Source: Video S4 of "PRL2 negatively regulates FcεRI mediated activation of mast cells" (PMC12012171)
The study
The authors ask what the phosphatase PRL2 does in mast cells when the high-affinity IgE receptor (FcεRI) is triggered. They compare mast cells grown from the bone marrow of wild-type mice (WT) and of mice lacking PRL2 in myeloid cells (KO).

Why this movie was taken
To test whether PI3K activity matters for calcium signalling in these cells. Cells were sensitised overnight with anti-DNP IgE, loaded with the calcium dye Fluo-8 AM (green, brighter when cytosolic calcium rises), and pretreated for 2 h with either DMSO (vehicle) or 100 nM wortmannin, a PI3K inhibitor. They were then stimulated with the antigen DNP-BSA (50 ng/mL), added at 1 min according to the paper, and filmed by time-lapse confocal microscopy. Four panels in a row, each centred on one representative cell: DMSO WT, DMSO KO, wortmannin WT, wortmannin KO. A clock in minutes is printed under each cell and runs from 0 to 5 min. No scale bar is visible in the frames seen.

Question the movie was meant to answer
How does the Fluo-8 signal behave over time after antigen in each of the four conditions, and does it differ with genotype or with the inhibitor?

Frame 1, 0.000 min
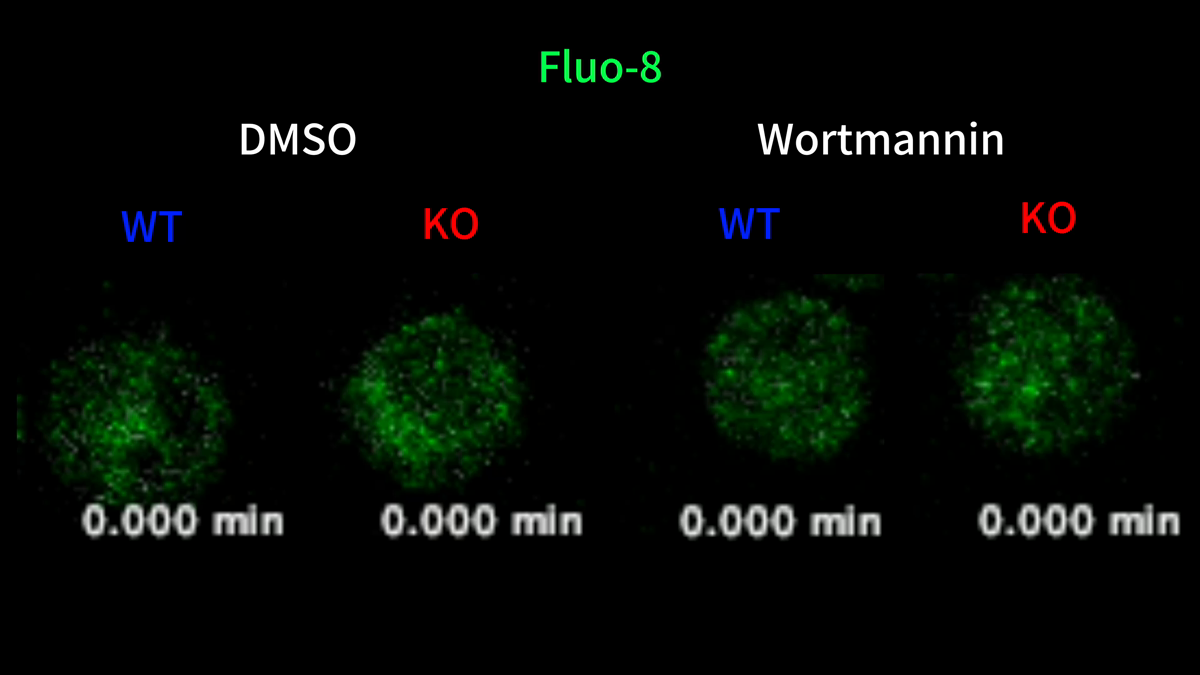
These four mast cells are at rest, armed but not yet triggered. Each carries anti-DNP IgE on FcεRI, and IgE alone, without antigen to crosslink it, normally drives little calcium signalling. In mast cells generally, multivalent antigen such as DNP-BSA clusters the receptors. Lyn and Syk then phosphorylate the LAT scaffold and activate PLCγ, whose product IP3 releases calcium from the ER. Store emptying lets STIM1 open Orai1 channels, and the resulting calcium entry sustains the rise that supports degranulation. PI3K can strengthen this route because its lipid PIP3 recruits Btk and PLCγ to the membrane. Wortmannin therefore tests how much of the calcium response depends on PI3K, and the KO cells test whether PRL2 restrains or supports it.

Antigen is still a minute away, and Fluo-8 is dim and grainy in all four cells, consistent with low resting cytosolic calcium. Neither PRL2 loss nor wortmannin has produced an obvious rise beforehand. The vehicle KO cell is somewhat brighter along one side, with a dimmer interior; this probably reflects uneven dye or organelle distribution, perhaps an off-centre nucleus, rather than a local calcium signal. Fluo-8 is not ratiometric, so small baseline differences could reflect dye loading; each cell's change from its own baseline will be more informative.

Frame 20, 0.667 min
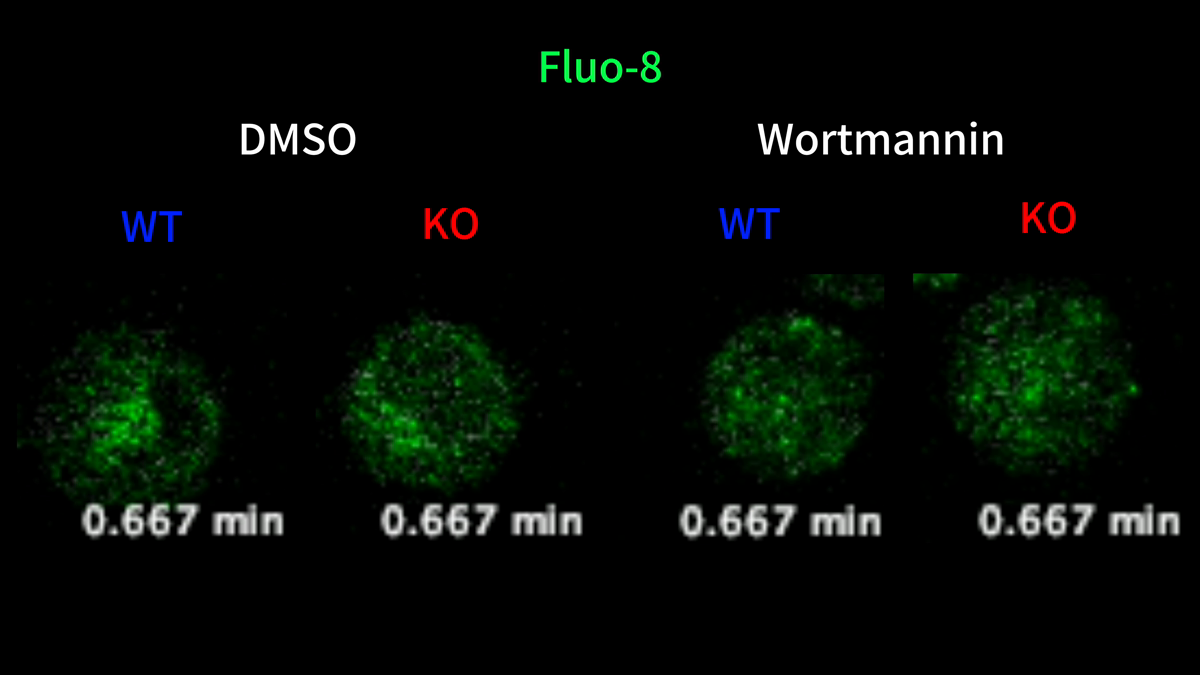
All four mast cells stay at resting calcium through these 40 seconds, as expected with antigen still about 20 seconds away. Fluo-8 remains dim, with only grain-like flicker, and no cell shows a sustained rise, a spreading wave or repeated spikes. The IgE-loaded receptors are therefore not driving an obvious calcium signal on their own in either genotype, with or without wortmannin. At rest, SERCA and plasma-membrane calcium pumps generally balance the slow leak into the cytosol.

The vehicle KO cell keeps its brighter side, and the vehicle WT cell keeps a brighter patch beside a dim area. A brief local calcium release would normally fade within seconds, so this persistence strengthens the earlier reading of uneven dye or organelle distribution, with the dim areas possibly nuclei. The steady baseline gives each cell its own reference for judging the antigen response, but says nothing yet about whether that response needs PI3K or PRL2.

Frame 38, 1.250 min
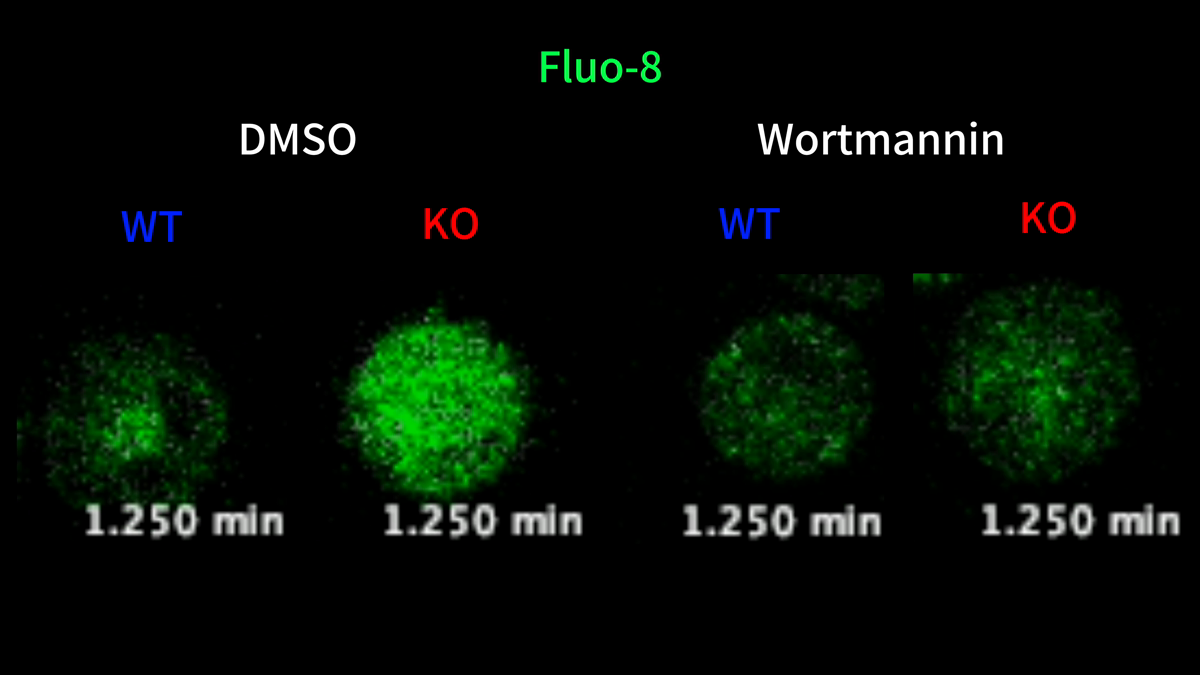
The vehicle-treated KO cell has fired a calcium response about 10 to 15 seconds after antigen, while the other three cells show no clear response. Fluo-8 sat only about 20% above rest at 1.083 and 1.167 min, with the dim interior slightly filled, then reached about three times rest across the whole cell within about 5 seconds. The small early step follows a brief jolt of the cell at 1.000 min, so it could be a slow calcium creep or a change of focus. A short lag followed by an abrupt jump fits clustered FcεRI driving PLCγ until IP3 reaches a threshold. IP3 receptors then probably release ER calcium regeneratively, because calcium itself promotes their opening. Orai1 entry may already contribute, but this dye cannot separate the two sources. The dim interior now brightens fully; if it is the nucleus, calcium has probably spread in through nuclear pores.

The early KO response could mean that PRL2 normally restrains or delays the signal, and the quiet wortmannin KO cell could mean that PI3K is needed. Response delays vary widely between single mast cells, so both readings are provisional. With vehicle WT also silent, wortmannin's effect in WT cannot yet be judged.

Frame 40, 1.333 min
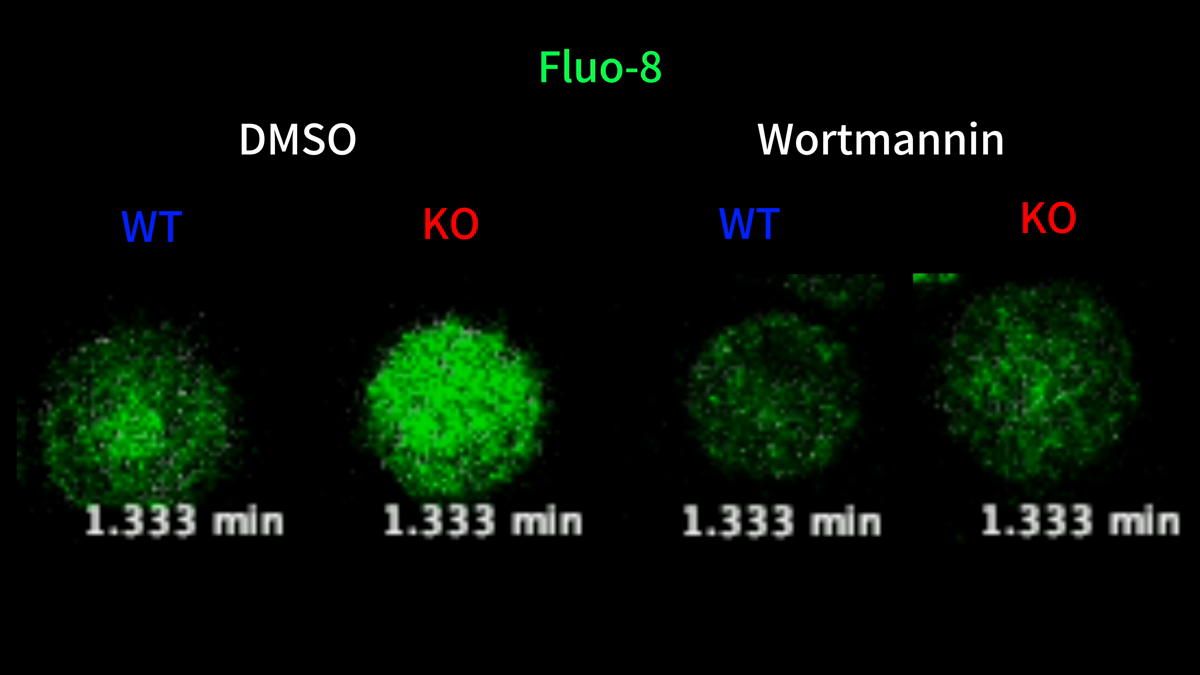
The vehicle-treated WT cell now fires its own calcium response, no more than about 20 seconds after antigen. Fluo-8 nearly doubles through the whole cell within 5 seconds, on every side of the central patch, and the dark area beside the patch fills in, as the KO interior did. The cell keeps about the same width, so a focus shift is an unlikely cause. PRL2-containing cells can therefore trigger the same abrupt release, and the lag differs from KO by only one 5-second interval. The larger genotype difference in this pair is size, roughly two-fold against three-fold.

The vehicle KO cell extends its rise slightly, so release and entry at least match removal by SERCA, plasma-membrane pumps and mitochondria. Parts of it approach the display ceiling, so its peak may be understated.

The wortmannin KO cell brightens by about a quarter over rest, with a visible step in these 5 seconds. This may be a weak response that survives PI3K inhibition, although the cell has also been broadening. The wortmannin WT cell stays at rest.

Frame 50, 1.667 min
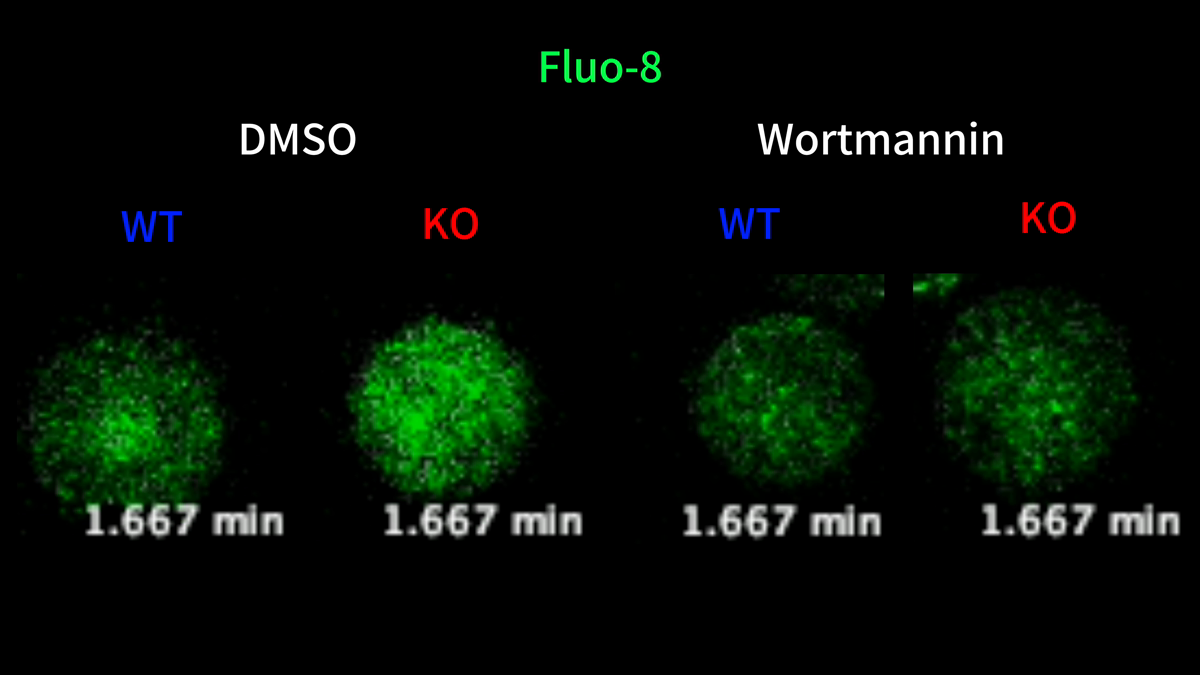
Both vehicle-treated cells pass their first calcium peak and stay well above rest. The KO cell's Fluo-8 eases down until about 1.58 min, then drops more sharply by 1.667 min, from about 3.2 to 2.5 times rest. Removal by SERCA, plasma-membrane pumps and mitochondria now exceeds supply, probably because ER release wanes as stores empty and IP3 receptors inactivate at high calcium. The last drop is too quick for bleaching alone. The WT cell holds nearly twice its resting level until 1.50 min and eases to about 1.7 times, with its dark area still filled. Its response is therefore sustained so far, and the remaining elevation in both cells may reflect Orai1 entry.

The wortmannin WT cell begins to brighten at 1.500 min, about 30 seconds after antigen, and reaches roughly 30% above rest at 1.667 min as its dim area partly fills in. The wortmannin KO cell stays about 20 to 30% above rest without a vehicle-like jump. PI3K inhibition thus seems to weaken the signal strongly in both genotypes rather than abolish it, although changes this small could include focus.

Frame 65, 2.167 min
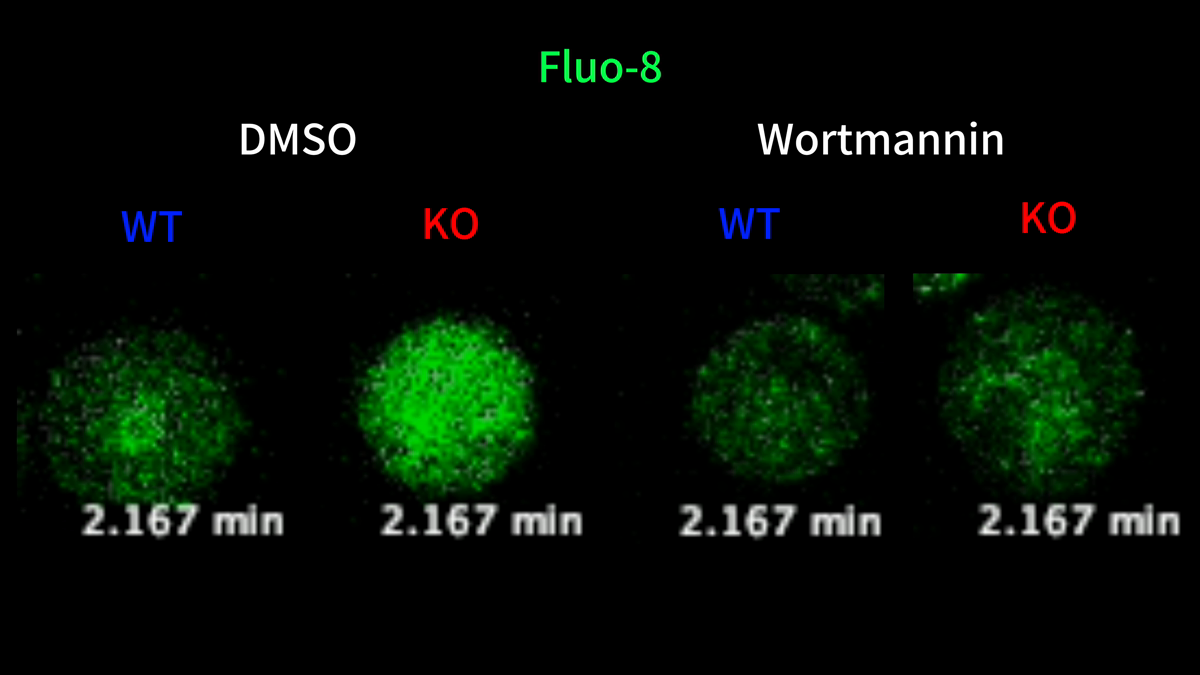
The vehicle-treated KO cell stops recovering and drives calcium up again more than a minute after antigen. Fluo-8 climbs from about 2.5 to 3.1 times rest in uneven steps, mostly by 1.833 min and again after 2.0 min, with a slight sag between. Supply has therefore overtaken removal again. STIM1-gated Orai1 entry through emptied stores probably provides much of it, though renewed IP3-driven release could contribute. Bleaching cannot explain the earlier dip, because the signal recovers. The persistently brighter patch probably marks dye-rich cytoplasm or organelles.

The vehicle WT cell declines from about 1.7 to 1.6 times rest by 2.000 min, then levels off with its once-dark area still filled. Its calcium therefore settles onto a raised plateau, lower than in KO, which also fits Orai1 entry balanced by pumping.

The wortmannin WT cell loses its brightening by about 1.833 min and its dim area reopens. This looks like a small, roughly 20-second transient, perhaps a little ER release without lasting entry. The wortmannin KO cell remains only about 10 to 20% above rest. Neither inhibited cell builds a vehicle-sized plateau, consistent with PI3K supporting the size and persistence of the response in both genotypes.

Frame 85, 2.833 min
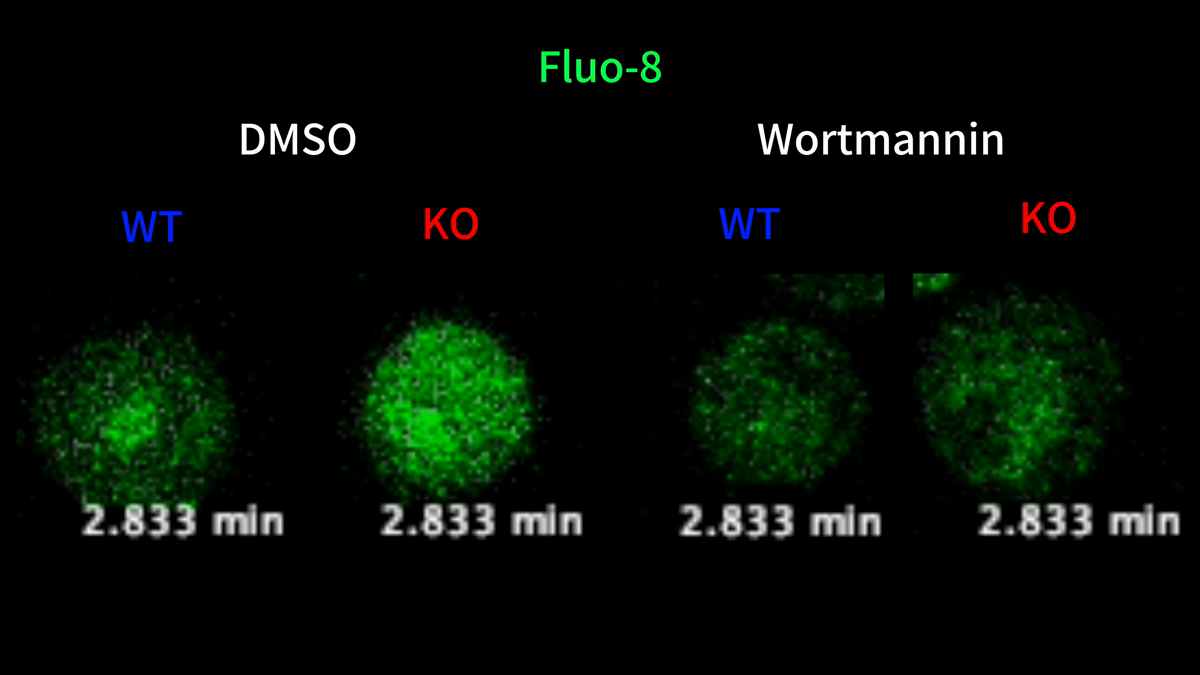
The vehicle-treated KO cell's calcium swings on a raised level nearly two minutes after antigen. Fluo-8 sags until 2.417 min, jumps back within 5 seconds to about 3.3 times rest at 2.500 min, matching its first peak, then falls steadily from 2.667 to 2.833 min, to about 2.6 times rest. Supply and removal therefore take turns leading. Bouts of IP3-receptor release, feedback of calcium on Orai1 and pumping by SERCA and the plasma membrane could all contribute. The quick recovery argues against bleaching, and two dips with one recovery in this interval suggest irregular oscillation without establishing it.

The vehicle WT cell also brightens again, from about 1.6 to 1.9 times rest at 2.333 and 2.417 min, before returning to its plateau by 2.500 min, with a smaller rise at 2.667 min. PRL2-containing cells can therefore probably renew the signal as well, though focus could contribute to swings this small.

The wortmannin WT cell stays within about 10% of rest apart from a brief flicker. The wortmannin KO cell drifts down to about 10 to 15% above rest. Neither shows renewed rises of vehicle size, consistent with PI3K supporting them.

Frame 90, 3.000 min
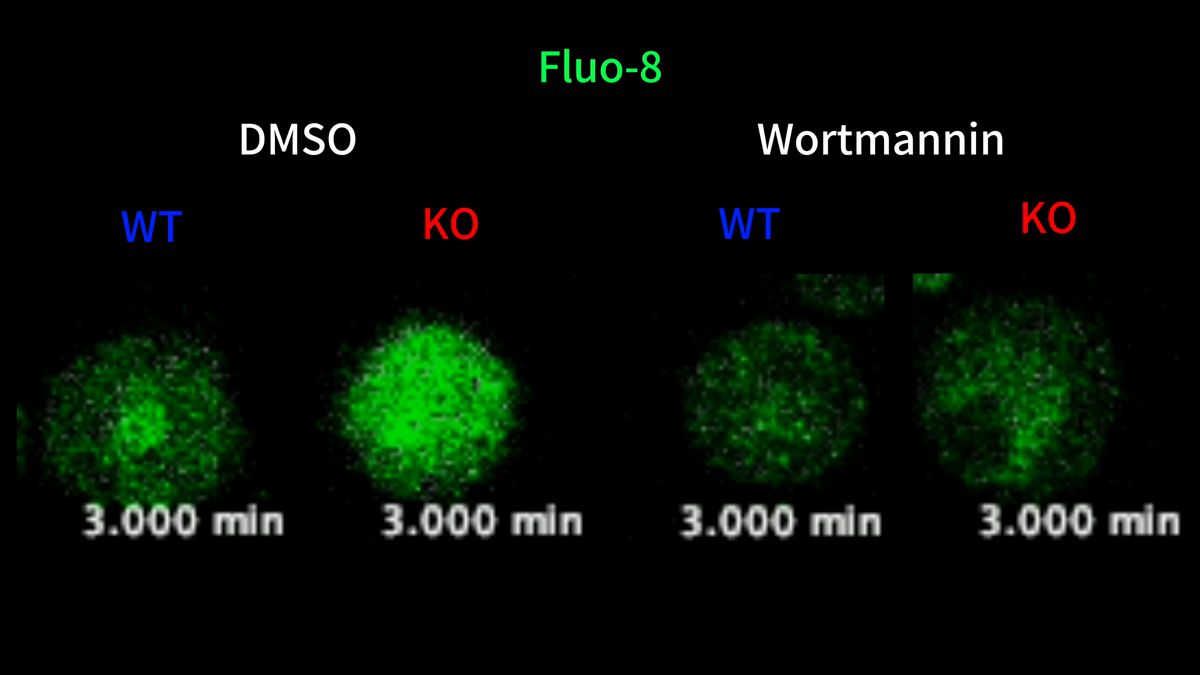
The vehicle-treated KO cell reverses its decline and drives calcium back up nearly two minutes after antigen. Fluo-8 rises from about 2.6 to 3.2 times rest across the whole cell by 2.917 min and changes little by 3.000 min, so the recovery takes about 5 seconds. The latest decline was therefore a brief trough, not the start of the response shutting down. The cell shifts sideways only after the brightening, so movement is unlikely to explain it.

Repeated partial falls and quick recoveries make irregular oscillation more plausible, and antigen-driven calcium oscillations lasting over five minutes are known in RBL mast cells [PMC4133723]. Stores partly refilled by SERCA, using calcium entering through Orai1, could support fresh IP3-receptor release, while fluctuating entry alone could look similar. Either way, FcεRI signalling probably remains active.

The vehicle WT cell stays about 1.6 times above its resting signal and rises only slightly, so its plateau continues without a comparable upstroke. The wortmannin WT cell stays within about 10% of rest, and the wortmannin KO cell remains about 10 to 15% above it. Neither shows a recovery like the vehicle KO cell's, consistent with PI3K supporting it.

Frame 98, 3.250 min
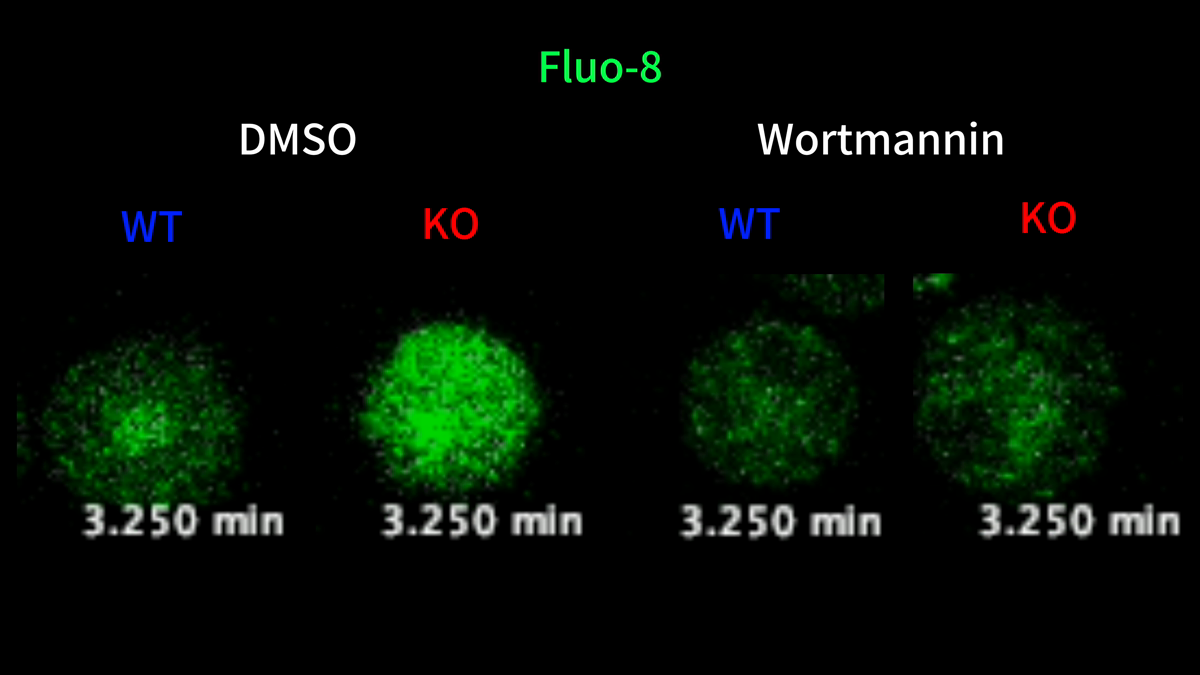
The vehicle-treated KO cell holds the high calcium it regained, more than two minutes after antigen. Fluo-8 stays around three times rest for these 15 seconds. A slight dimming at 3.083 min recovers by 3.167 min, but it is too small to separate from flicker or the cell's movement, so it adds no clear cycle to the possible oscillation. ER release alone would probably fade as stores drain, so this maintained level fits continuing Orai1 entry balanced by pumping, although the dye cannot show the source. The dye-rich patch moves with the cell, as expected of a cell structure rather than a travelling calcium wave.

The vehicle WT cell dims slightly but stays about one and a half times its resting signal, and its once-dark area remains filled. It too is probably balancing entry against removal, at a lower level than KO. The wortmannin KO cell's small excess over rest shrinks to under 10%, and the wortmannin WT cell stays close to rest. Without PI3K activity, neither cell keeps a vehicle-like plateau, but one cell per condition cannot establish the requirement.

